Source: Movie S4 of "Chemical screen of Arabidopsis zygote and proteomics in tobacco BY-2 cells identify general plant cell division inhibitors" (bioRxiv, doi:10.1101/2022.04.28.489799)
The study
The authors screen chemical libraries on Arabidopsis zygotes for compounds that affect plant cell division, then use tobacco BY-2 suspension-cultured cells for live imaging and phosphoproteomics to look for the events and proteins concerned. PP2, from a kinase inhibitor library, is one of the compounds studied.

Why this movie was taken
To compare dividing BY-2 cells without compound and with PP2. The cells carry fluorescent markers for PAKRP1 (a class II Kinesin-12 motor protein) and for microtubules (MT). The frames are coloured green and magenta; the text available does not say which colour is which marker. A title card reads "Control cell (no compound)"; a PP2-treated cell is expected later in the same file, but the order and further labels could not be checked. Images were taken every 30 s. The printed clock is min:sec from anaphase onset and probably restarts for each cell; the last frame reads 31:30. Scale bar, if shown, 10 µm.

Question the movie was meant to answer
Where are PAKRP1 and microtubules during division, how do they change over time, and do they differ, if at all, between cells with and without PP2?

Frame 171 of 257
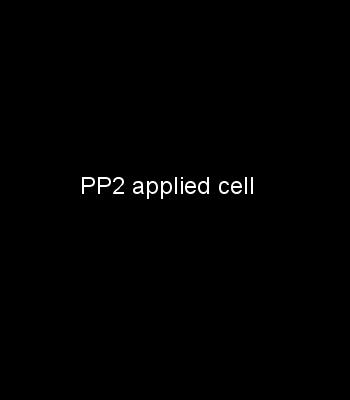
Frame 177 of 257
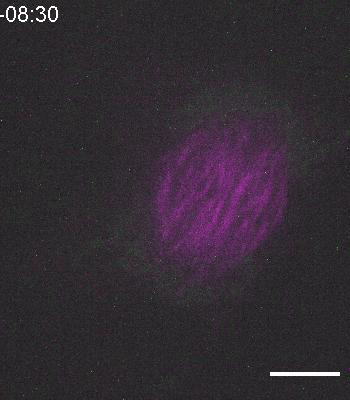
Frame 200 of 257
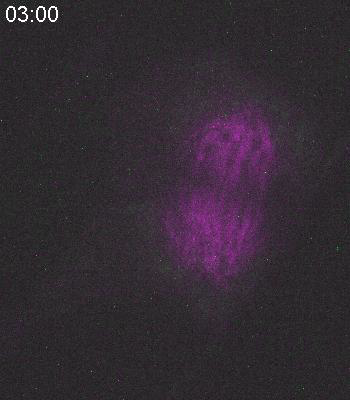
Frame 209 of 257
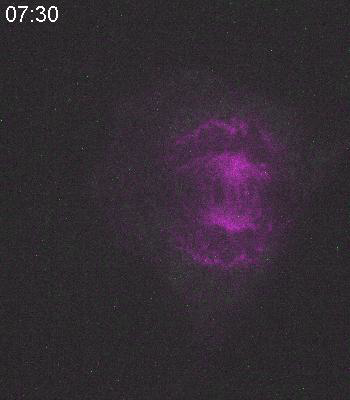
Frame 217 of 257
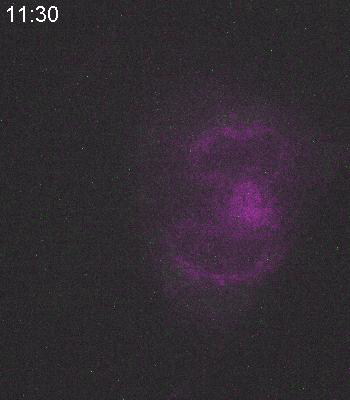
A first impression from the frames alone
The PP2 array builds its nucleus-facing parts but lacks a dense plus-end region. Seen: at 5:30 to 7:30 the strongest microtubule signal forms two plates against the nuclei, with only fine strands in the wide space between. The control at 5:30 to 9:00 is dense right up to a narrow midzone seam. Established: phragmoplast plus ends lie largely toward the midzone. Inference: nucleation or minus-end anchoring near the nuclei may be largely intact, while plus-end growth, stability or outward movement of nucleation sites fails. This separates two steps that the control shows as one.

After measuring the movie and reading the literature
PP2-treated division array stays hollow, then collapses
In one of three PP2-treated cells filmed every 30 seconds, the microtubules between the two chromosome sets sit for about four minutes as two clumps with a wide, sparse gap instead of filling in to a tight double band, and then merge into one clump; the movie cannot say why.

What counts against a broad claim comes first. The balanced two-clump pattern appears in 1 of 3 PP2 cells filmed at 30 s. The tests the first reader's mechanism needs (plus-end comets, nucleation sites, photobleaching) cannot be run on any movie of this paper, so the mechanism is untested.

In that one cell the observation is real. A phragmoplast is the paired microtubule array that builds the new plant wall. In the untreated cell of Movie S4 the anaphase spindle opens a shallow gap and within two to three minutes both halves are dense up to a narrow seam where the kinesin PAKRP1 gathers; the minimum between halves is 0.66-0.75 of peak at 5:30-9:00. In the PP2 cell, from about 3:30 to 7:30, two bright clumps lie 8-11 µm apart with a minimum near half of peak and fine strands between. Box width, background and axis angle do not remove the contrast. No central PAKRP1 line is detectable there, though the same measure finds it in both BY-2 controls.

Three limits apply. The hollow state ends: from 8:00 the clumps approach, the centre fills, and one peak remains at 10:00. The clumps emerge from the half-spindles and may be remnants, the first reader's own refuting condition. And the S5 PP2 cell has one dominant mass with at most a lopsided, off-centre gap of 0.55, while the moss PP2 cell has none. All three lack a proper phragmoplast; the two-clump shape is not the shared effect.

My best explanation is that midzone-facing microtubules, mostly remnant, are not joined and filled at the midzone and then collapse together (0.6). Intact nucleation with failed plus-end growth is possible (0.12). Total tubulin does not decide: it falls in PP2 and barely changes in control.

The paper reports the gap, the missing kinesin and the central bundles, and Fig. 3C uses this movie, skipping 4:00-8:00. Fig. 1K shows a two-lobed body in a PP2 zygote, labelled spindle; its stage is unknown and it is not counted. Fig. S1B is too coarse. The nearest independent result is loss of TIO kinase, where phragmoplast initials form, fail to become a disk and dissolve at the cell centre in 20 of 45 divisions; its authors call PP2 strikingly similar. Wide midzone gaps are known from MAP65-3 mutants. What is left as new is a single-cell timing detail.

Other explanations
(a) First reader's version, nucleation or minus-end anchoring intact and plus-end growth or outward nucleation failing: 0.12. For: pools brighten (62-74 to 75-82, 4:00 to 6:30-7:00) while the centre stays low. Against: no test of it was possible; the centre later fills; pools may be remnants (its own refuting condition); 1 of 3 PP2 cells.
(b) Lost antiparallel cross-linking (MAP65-3 or Kinesin-12 type), a narrower form of the best explanation, about 0.4 within it. For: atmap65-3 has a wider midzone gap and loses PAKRP1 there. Against: MAP65 not imaged.
(c) Geometry or focal plane, 0.15. For: treated cell is longer at 2:00 (peak separation 13.4 against 11.3 µm), the view changes at 2:30-3:30, and the S5 PP2 cell is lopsided, perhaps from tilt. Against: no focus loss by texture; gap lasts about nine frames and at every angle tested is deeper than in control.
(d) Cell-to-cell variation: 0.13. For: 1 of 3. Against: both BY-2 controls fill the midzone and neither PP2 BY-2 cell makes a proper seam.

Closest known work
PMC13323771 (EMBO J 2026, opened in part), nearest independent result: after loss of TIO kinase, phragmoplast initials form but fail to become a disk and often dissolve into amorphous central tubulin networks in 20 of 45 Arabidopsis root divisions; it says PP2 is strikingly similar. Same: early stage kept, midzone array not built, collapse at the centre. Differs: genetic, root cells; no axial gap measurement in the passages read.
PMC9971157 (journal version of source, opened in part): same cell, gap and failed phragmoplast; in the passages read the 4:00-8:00 stage is neither described nor measured.
PMC9643714 (opened in part): atmap65-3 has a wider midzone gap and MTs radiating from daughter nuclei; fixed roots, cross-linker loss.
PMC6747500 (review, opened in part): MAP65-3 mutants have wide midzones and lose PAKRP1; kin12a kin12b microspores lack bipolar arrays.
PMC11074315 (opened in part): aur1 aur2 midzone gap over twofold wider by the end of cytokinesis, but a phragmoplast forms.
Left as new: the 30-s timing and depth of the hollow stage in one PP2 cell.

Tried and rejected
Repeated frames or gross focus loss as the cause: not supported. Choice of axis, box width or background: gap survives all. Hidden PAKRP1 line in the PP2 gap: not found by a measure that finds it in both BY-2 controls. Repetition in S5 PP2: came out against (one dominant peak 112-118, weak second peak 60; only a lopsided off-centre gap of 0.55 at 6:30). Repetition in S6 PP2: came out against; the moss control also shows almost no gap (0.80-0.93), so moss is a weak test. S3 and S7: too coarse. Summed tubulin as a test of new assembly: uninformative.

